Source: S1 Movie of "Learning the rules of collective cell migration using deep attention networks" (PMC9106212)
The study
The authors film cultured cell sheets of several types, track the nuclei, and train neural networks on the tracks alone to ask which neighbouring cells best predict how a given cell will turn.

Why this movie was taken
It is the representative recording of one of the cell types compared, human umbilical vein endothelial cells (HUVEC). The cells were seeded in a silicone microwell on fibronectin-coated glass and incubated about 16 h to form a confluent layer; the stencil was removed before imaging. No drug treatment is mentioned for this movie. Grey is phase contrast (4x objective), showing cell bodies; red is the overlaid fluorescent nuclear stain (the methods give the live DNA dye NucBlue, so red is a display colour). Single panel. One frame every 10 min, 140 frames; printed clock in h:min, 00:00 to 23:10. Scale bar 300 µm. Where in the tissue this field lies is not stated.

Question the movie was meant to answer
How do endothelial cells in a sheet move over about a day, and how does each cell's movement relate to that of its neighbours?

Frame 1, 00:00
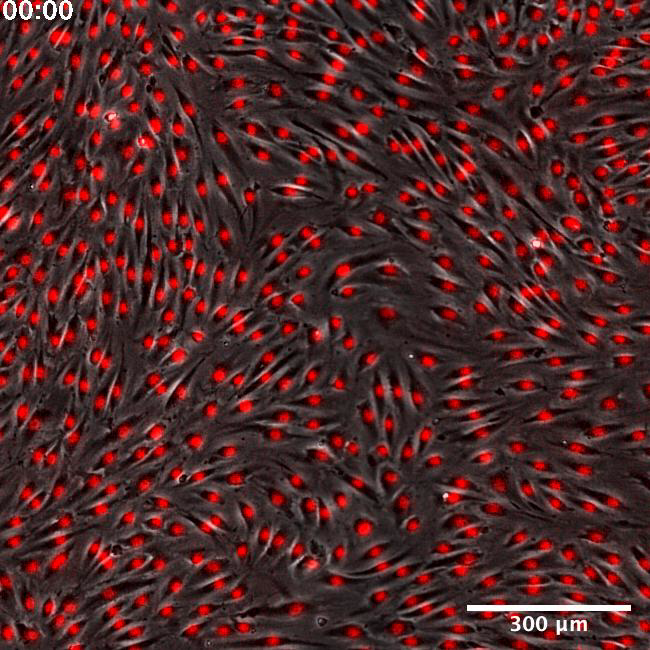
These are endothelial cells from the human umbilical vein, the kind that line blood vessels, here forming a confluent sheet on fibronectin. In endothelium generally, each cell grips the matrix through integrins, pushes out a lamellipodium at its front and retracts its rear by actomyosin contraction. VE-cadherin junctions tie it to its neighbours; in other endothelial work, contraction at a leader's rear pulls on its follower's front, and the junction becomes asymmetric before the follower turns (PMC8110786). None of these molecules is labelled here. NucBlue marks DNA, so each nucleus gives a cell's position, and the experiment asks which neighbours' movements best predict its next turn.

The sheet is already continuous, with about 470 nuclei and no free edge in view. Most cells are spindle-shaped and lie parallel to those beside them, forming aligned domains a few hundred micrometres wide whose axes differ, so the order is local. Below the middle, a lens of cells lies crosswise to the sheet around it, so the axes cannot join smoothly: comet-like orientation defects sit near the lens's ends and trefoil-like ones along its sides. At its upper end nuclei are sparse, and a few broadly spread cells curve around one another. A few bright, compact cells could be dividing or dying. Alignment gives an axis of likely travel but not a direction; one frame cannot show whether neighbours move together or slide past each other in opposite directions.

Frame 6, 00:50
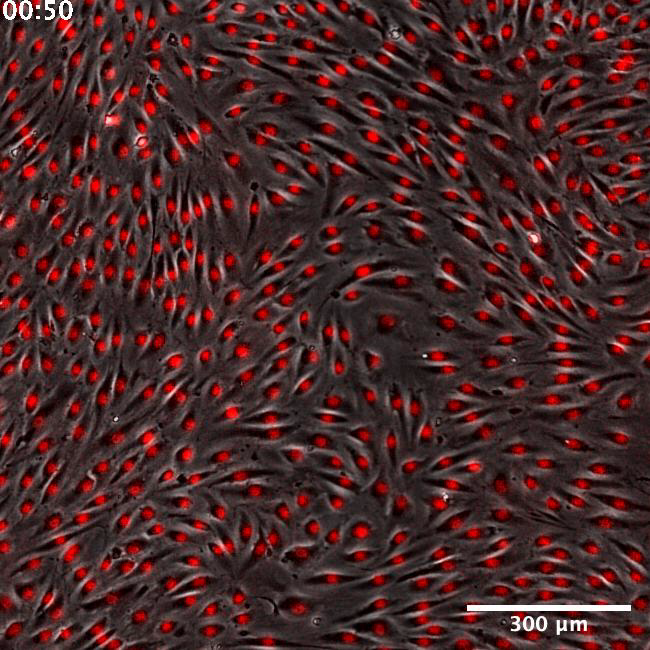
The endothelial sheet is flowing while it stays confluent, and neighbouring cells move at very different speeds. Around the sparse centre, spindle cells along the upper arc have followed their long axes in one direction, carrying their nuclei roughly 30 µm in 50 min. The broad cell beneath them moved only about a third as far, and other spread cells with large nuclei elsewhere hardly moved. The arc cells therefore slide past a slower neighbour, so their junctions probably remodel as they pass, though junctions are not visible here. The spread cells may be held by more matrix adhesion.

Domain axes are largely preserved, while cells within them exchange neighbours. The arc moves like part of a rotation, but cells on the other sides do not complete a circle, so a vortex is not supported.

Several bright, compact bodies in the upper sheet stayed nearly in place without visibly dividing, which favours dying cells or attached remnants over mitosis.

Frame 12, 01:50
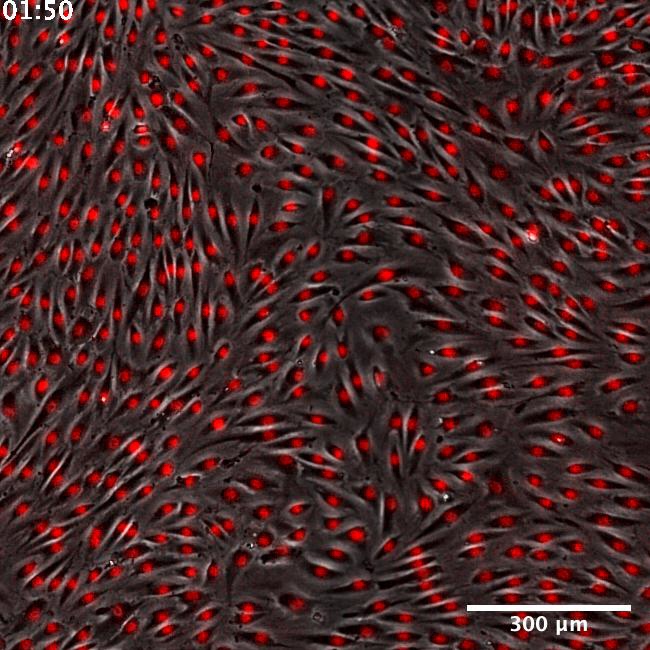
The endothelial sheet keeps shearing internally while staying confluent. Over this hour the leading arc cell carried its nucleus roughly 45 µm along its axis, while the broad cell beneath it moved about half as far, away from the arc. That cell is therefore slow rather than anchored. Spindle cells below it are sliding away from the centre, and just beside it two parallel neighbours appear to have passed each other in opposite directions. If so, alignment there sets the axis but not the direction, so a neighbour's orientation alone would be a poor guide to a cell's heading.

In the aligned domain on the left, cells keep their common axis while their nuclei interleave, partly filling a nucleus-poor strip. A long, thin, dark process among them shortened into a compact body by 01:20 and then stayed put, perhaps a released cell tail or a stretched remnant.

The bright bodies persist without splitting, further favouring remnants or dying cells over mitosis.

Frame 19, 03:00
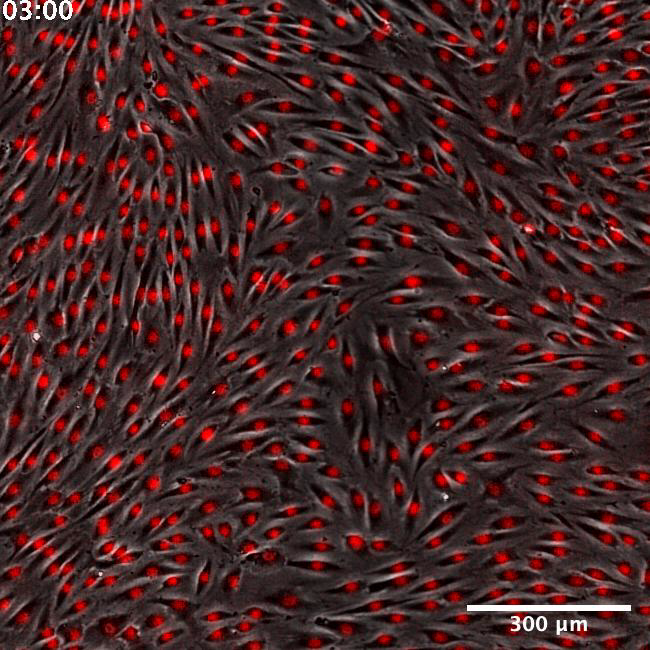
The broad central cell has switched from a spread to a spindle form, so slow, spread behaviour is a reversible state rather than a separate cell type. Its apron narrows through about 02:40, and its nucleus, which shifts only about 20 µm, ends among elongated cells lying across the arc. Renewed front-rear polarity and rear contraction could do this, though neither is labelled. Two other spread cells, lower in the sheet, barely moved over the same 70 min, while the arc cell advanced roughly another 45 µm.

Cells keep sliding along their shared axes: a stack of side-by-side nuclei near the lower edge broke up, while similar rows formed in the left domain. Nucleus-poor patches opened there remain covered by cell bodies.

The dark body I described as staying put lengthened again at 02:00–02:10, which favours a remnant pulled by passing cells over a released tail. A compact bright body appeared near the left edge by 02:40 and did not split, probably a dying cell or debris.

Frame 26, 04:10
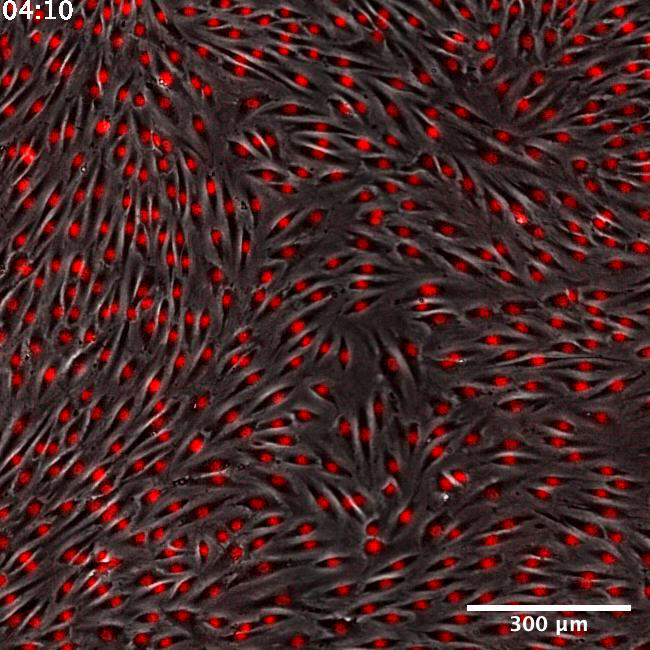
The endothelial sheet is still shearing inside stable domains, and much of the disorder sits where domains meet. Below the sparse centre, spindle cells carry their nuclei roughly 25–40 µm away from the arc. Where this stream meets cells lying crosswise, two nuclei crowd together by 03:40 and end up stacked across their earlier side-by-side line. Both were present at the start, so this is rearrangement rather than division, probably as cells with crossed axes obstruct each other.

The arc's leading cell has slowed to about 30 µm over 70 min. The formerly broad cell stays elongated and carries its nucleus about 40 µm away from the arc, the opposite way. A broad, flat apron opens between it and the arc, probably cytoplasm spread or stretched to keep the sheet closed. Above the arc, a spread cell hardly travels but appears to turn toward its neighbour's axis, consistent with contact guidance.

The bright body near the left edge is carried tens of micrometres, then shrinks and fades without splitting, further favouring debris or a dying cell. In the lower-left domain, a compact dark body is drawn into a beaded thread, probably a remnant stretched by passing cells.

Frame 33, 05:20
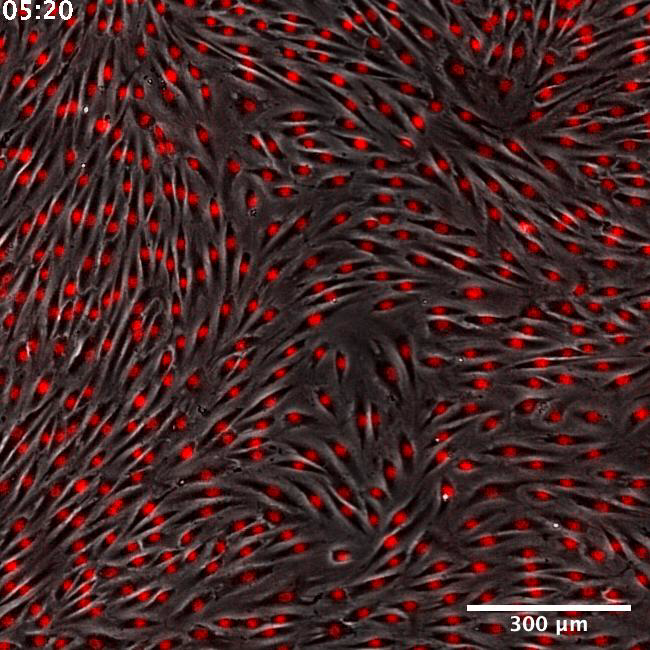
The sheet is untangling some local conflicts while its domain pattern persists. In the lower-left domain, stubby cells lying at mixed angles become longer and more parallel. One compact cell there, lying across its neighbours until about 04:40, can no longer be picked out as crosswise by 05:00, so it probably turned onto their axis by contact guidance. The crowded pair below the centre also separates, suggesting that blockage by crossed neighbours is temporary. Beside it, a cell has been compact and bright-rimmed since 04:20; it has not divided, and may be squeezed, rounding up or dying.

Speeds still differ between neighbours. Along the arc, many nuclei advance roughly 35–45 µm, while those beneath the broad apron shift about 10–20 µm. The arc's leading cell, which has a large nucleus, speeds up to cover about 80 µm and overtakes its neighbours. It had slowed before 04:10, so its speed fluctuates, and a large nucleus does not mark a slow cell.

In the upper right, a second patch of spread cells widens as spindle cells fan around it. The beaded thread recoils into a small body, fitting a stretched remnant.

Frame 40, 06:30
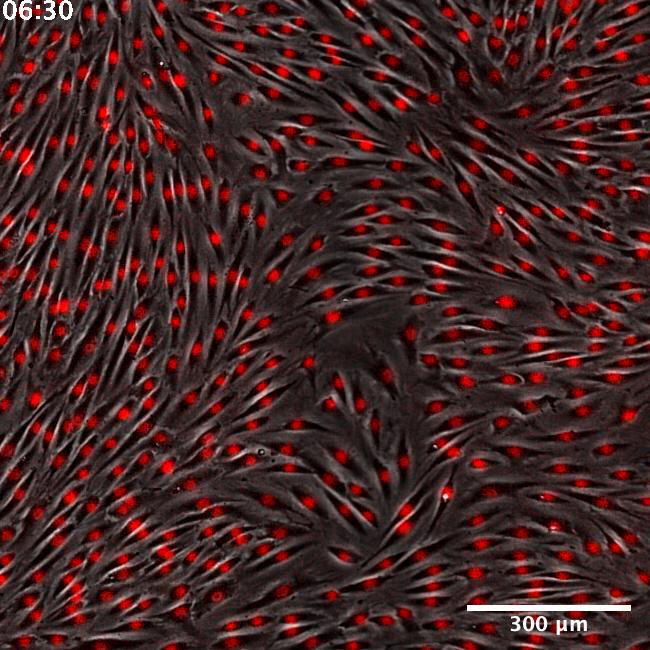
Endothelial cells pull apart around the centre while the sheet stays closed. The nucleus at the inner edge of the arc moves about 30 µm one way, while one just below it moves about 25 µm the other. A third, at the far side, climbs toward the arc, and the broad apron between them widens. A thin lamella probably stretches or spreads to cover the space, and its faint parallel streaks may reflect tension, though actin is not labelled.

In the left domain, more than ten nuclei come abreast in a row across the cell axis by 06:00–06:10, then stagger by 06:30. Such rows seem to be passing alignments between cells sliding at different rates, not a lasting front. A tight nuclear cluster nearby loosens too.

The compact cell below the centre elongates into a spindle from about 06:00, so it was probably squeezed or briefly contracted, not dying or dividing. The fast large-nucleus cell keeps its heading, covering nearly 60 µm, which shows persistent motion.

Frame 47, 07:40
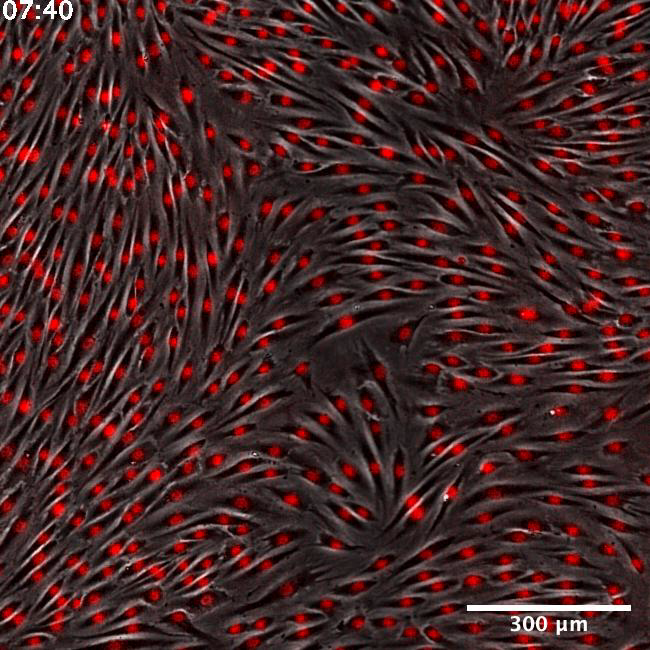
The endothelial sheet keeps opening around its centre, while the cell that was broad at 00:00 starts to reach into the gap. The arc's inner cell carries its nucleus roughly 30 µm onward and the cell at the opposite edge of the broad apron retreats by about 15–20 µm. From the lower side, the formerly broad cell, now a spindle, extends a thin process into the apron, probably pushing a protrusion over or beneath the lamella rather than into empty space.

The lens of crosswise cells is losing its upper end. A comet-like and a trefoil-like orientation defect had been drawing together beneath the arc; by about 07:00 both are gone, so cell axes there now join smoothly, as expected when opposite defects annihilate.

Lower down, cells settle into a clearer fan whose long axes converge on the remaining comet-like defect. Nuclei closest to it shift only about 10–20 µm, so opposing or crossed headings probably stall cells there.

In the left domain, the row of abreast nuclei has staggered further, supporting a passing alignment. The fast large-nucleus cell holds its heading but covers only about 45 µm, so its direction outlasts its speed. No division is evident.

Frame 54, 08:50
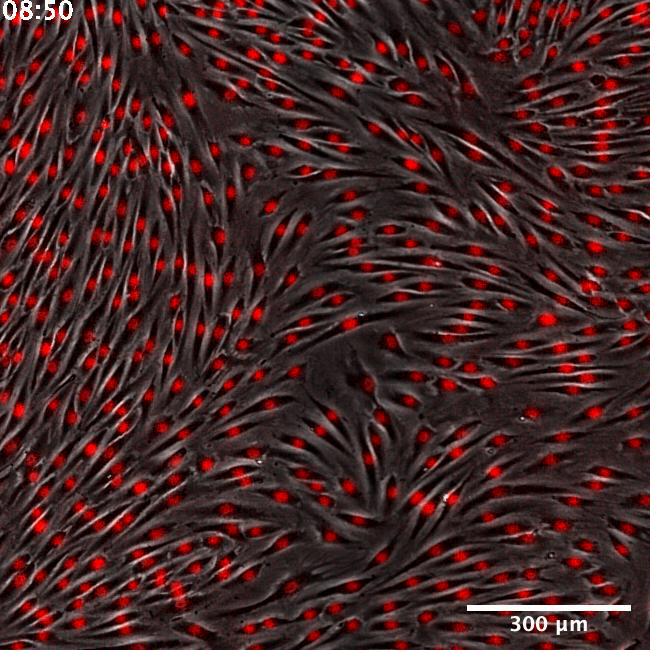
The central gap has stopped widening and is partly closing from its flank, so the sheet's flow there has changed direction. The arc's inner cell has almost stalled, while a cell on the apron's far side, which had climbed toward the arc by 06:30, carries its nucleus roughly 30 µm inward. Neighbours behind it follow by about 25–50 µm, leaving a nucleus-poor but covered patch behind them, so probably thinned, spread cells fill the space. The spindle I described as reaching into the gap shifts its nucleus about 30 µm, mostly along the gap's lower edge, while its thin process shortens. That protrusion probably gave way to a broader one, since the cell lies against the apron and has not left the gap.

In the fan below, some nuclei move perhaps 30–40 µm toward the convergence point, so cells are not always stalled there.

Nuclei briefly stack across the cell axis in the lower-left domain and line up in the upper right by 08:40–08:50, again consistent with cells sliding at unequal speeds. The fast large-nucleus cell slows to about 35 µm, keeping its heading.

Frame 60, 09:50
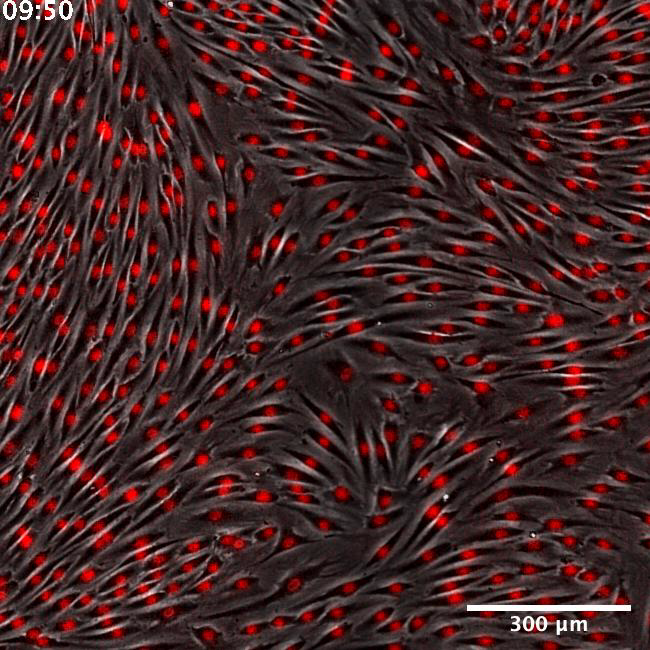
The endothelial cell that probed the gap is now moving its own body into it, so the gap is filling by cell entry as well as by spreading. It is the cell that was broad at 00:00 and later became a spindle; its nucleus advances roughly 40 µm, its long process is gone, and it ends within the apron as a spread cell again. The arc's inner cell shifts only about 10–15 µm. Nuclei behind the entering cell follow by about 20–40 µm, which fits follow-the-leader migration, though junctional guidance is only a guess. A spread cell below the fan hardly moves, so the inflow is local.

The large-nucleus cell that led the arc, persistent for nearly nine hours, almost stops, covering only about 10 µm. Persistence here is therefore long but not permanent.

In the lower-left domain, a cell that travels about 40 µm or more along the shared axis draws level with slower neighbours. By 09:20–09:30 four nuclei form a row across the axis, and the row then drifts together by about 10–15 µm without dispersing. Another row beyond the arc also lasts more than 30 min, while the upper-right row staggers. This qualifies my earlier view: such rows can arise from unequal speeds, yet some cells then briefly match speed. No division is evident.

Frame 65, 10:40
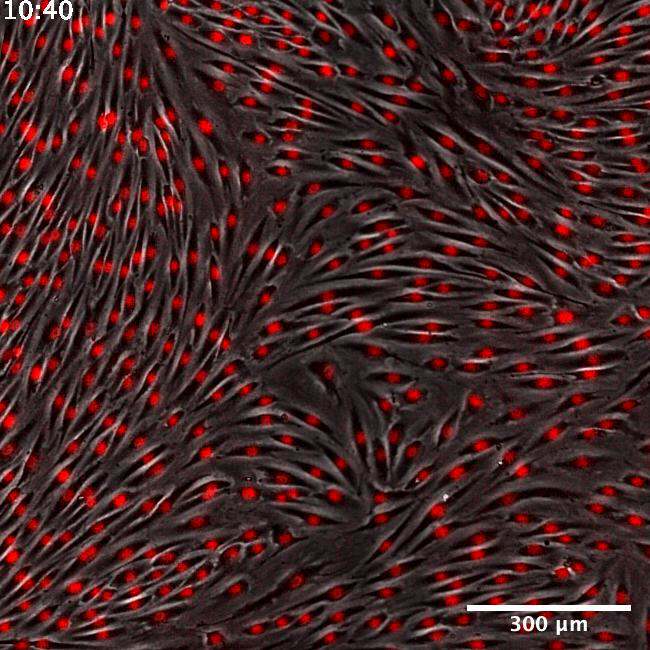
The endothelial cell that entered the central gap keeps crossing it but leaves its neighbours behind. Its nucleus advances about 30 µm, while the nearest nucleus behind it shifts only about 5–10 µm, so their spacing grows by roughly 25 µm. Another trailing cell covers about 20 µm. This weakens my follow-the-leader reading: its persistence probably comes from its own polarity rather than a train of coupled followers. Its outline also sharpens, perhaps as the spread body contracts.

Beyond the arc, the row of abreast nuclei breaks up. One nucleus travels about 30 µm along the shared axis, and another appears to go about 50 µm the opposite way, so speed matching there was temporary. In the lower-left domain, the crosswise row moves about 25–30 µm along the axis and loosens, yet its members keep similar speeds and a common heading. Alignment thus permits both counterflow and local co-movement.

Nuclei at the fan's convergence point shift by no more than about 10 µm, fitting stalling near a defect. No division is evident.

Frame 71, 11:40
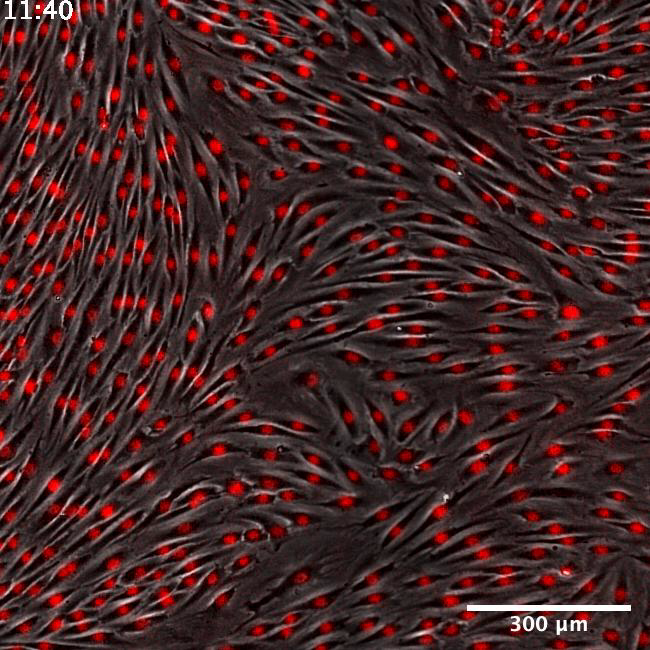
The fan of endothelial cells beneath the central gap is coming apart, so stalling at its convergence point was temporary. The point stays sharp until about 11:00. By 11:20 the fan cells no longer taper down to it, and cells lying crosswise occupy the space where their tails had met. Two fan nuclei then end about 45 µm closer to the gap. The cells probably released their rears and moved toward the less crowded side, though being squeezed forward by neighbours streaming in from either side would look similar. The comet-like defect at the fan's point shifts with them, roughly 70 µm toward a trefoil-like one beside the gap. The fan in the upper right has also lost its convergence point, leaving mostly parallel spindles.

The cell crossing the gap keeps its heading and covers about 35 µm at a steady pace. Of the cells behind it, one on the flank and one from the fan now cover about 43–45 µm toward the gap, the fan cell closing from about 135 to 95 µm, while others trail by 10–25 µm. The inflow is therefore recruiting cells unevenly.

In the lower-left domain, a compact cell becomes ringed by a bright rim while shifting about 25–30 µm along the shared axis. It may be contracting or detaching; it has not divided.

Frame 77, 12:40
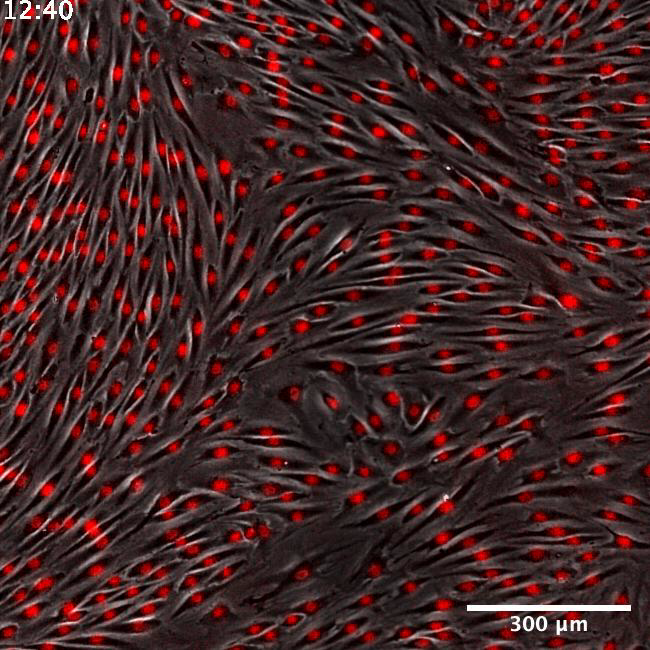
The former fan of endothelial cells is losing its radial order and spilling into the central gap. The gap-crossing cell keeps its heading, carrying its nucleus roughly 35–40 µm, while a fan cell enters behind it, covering about 35–40 µm. Former fan cells now look shorter, curved and mixed in axis because the comet-like defect has been driven into this cluster, within about 75 µm of the trefoil-like one, and axes must turn sharply between them. Probably they bend around each other under steric and junctional constraint; the curved outlines alone do not show rotation.

In the lower-left domain, the four-nucleus row travels about 35 µm along the shared axis with its spacing nearly preserved, showing sustained co-movement. Closer to the centre, three abreast nuclei crowd instead: the one nearest the gap shifts about 25 µm toward the others, which barely move, so their spacing shrinks from roughly 45 to 25 µm. New rows also form across the arc.

The bright-rimmed compact cell flattens without dividing, favouring temporary contraction over detachment.

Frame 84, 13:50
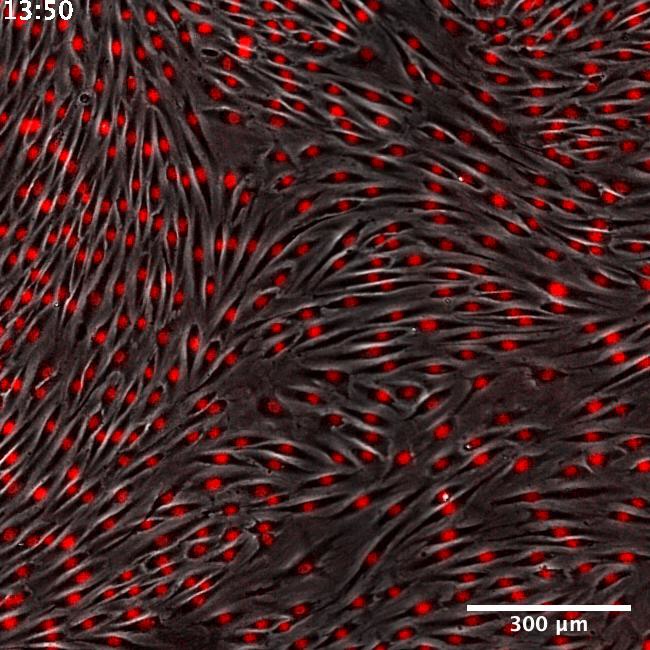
The tangle of endothelial cells that replaced the fan has sorted itself out because the two opposite orientation defects in it have met and vanished. At 12:40 its cells were short, curved and mixed in axis; by about 13:00 neither the comet-like nor the trefoil-like defect can be found, and by 13:30–13:50 most cells lie as spindles along a shared oblique axis, with a few curved outlines left toward the arc. Entry into the central gap probably relieved crowding, letting cells elongate and align by contact guidance. In myoblast sheets, mobile comet-like defects likewise annihilate with trefoils while cells keep moving along their axes (PMC10019763).

The gap-crossing cell still holds its heading and covers about 45 µm. A cell behind it appears to keep pace, advancing about 35–40 µm, so following may be real here, although shared access to open space would look the same. The spread cell below shifts only about 10 µm. The large-nucleus cell that once led the arc now drifts back by about 30 µm, so its direction reversed after a long stall.

In the lower-left domain, the four-nucleus row travels another 45–50 µm along its axis and stays together, strengthening the case for sustained co-movement. Nearer the gap, another row draws closer together. No division is evident.

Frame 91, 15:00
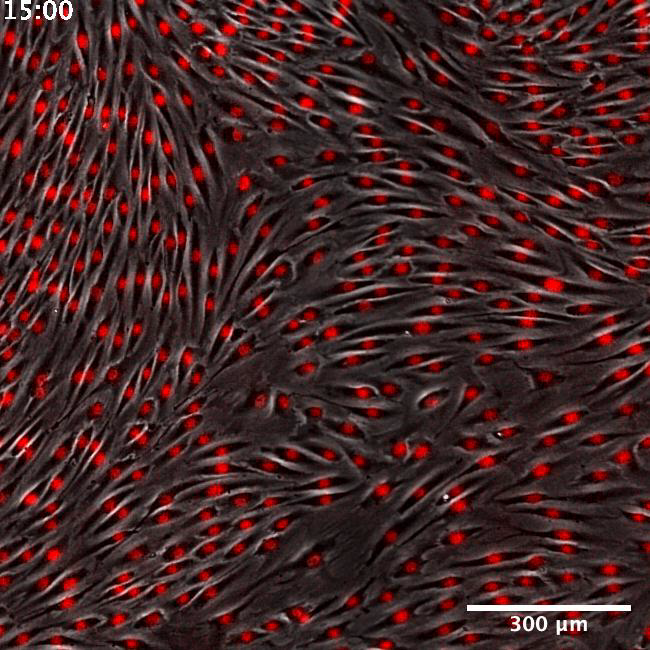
Endothelial cells are now entering the central gap faster than the cell that led them in, so the inflow looks more like a small stream than a lone migrant. The gap-crossing cell keeps its heading but slows to about 25 µm, while the cell behind covers roughly 50 µm and cuts their spacing from about 75 to 40 µm. A bright crescent appears between them by 14:40, probably a thickened or folded margin where the follower's front meets the leader's rear. Equal pace at 13:50 was therefore brief, and fixed towing is unlikely. Another nucleus, along the arc side of the gap, appears to advance about 50 µm.

Behind the stream, a cell becomes compact and bright-rimmed while neighbours pass it, probably contracted or squeezed; it has not divided.

In the lower-left domain, two touching nuclei separate from roughly 20 to 45 µm because one advances about 40 µm and the other barely moves. Three nuclei abreast nearby crowd together instead, again showing unequal speeds within one aligned domain.

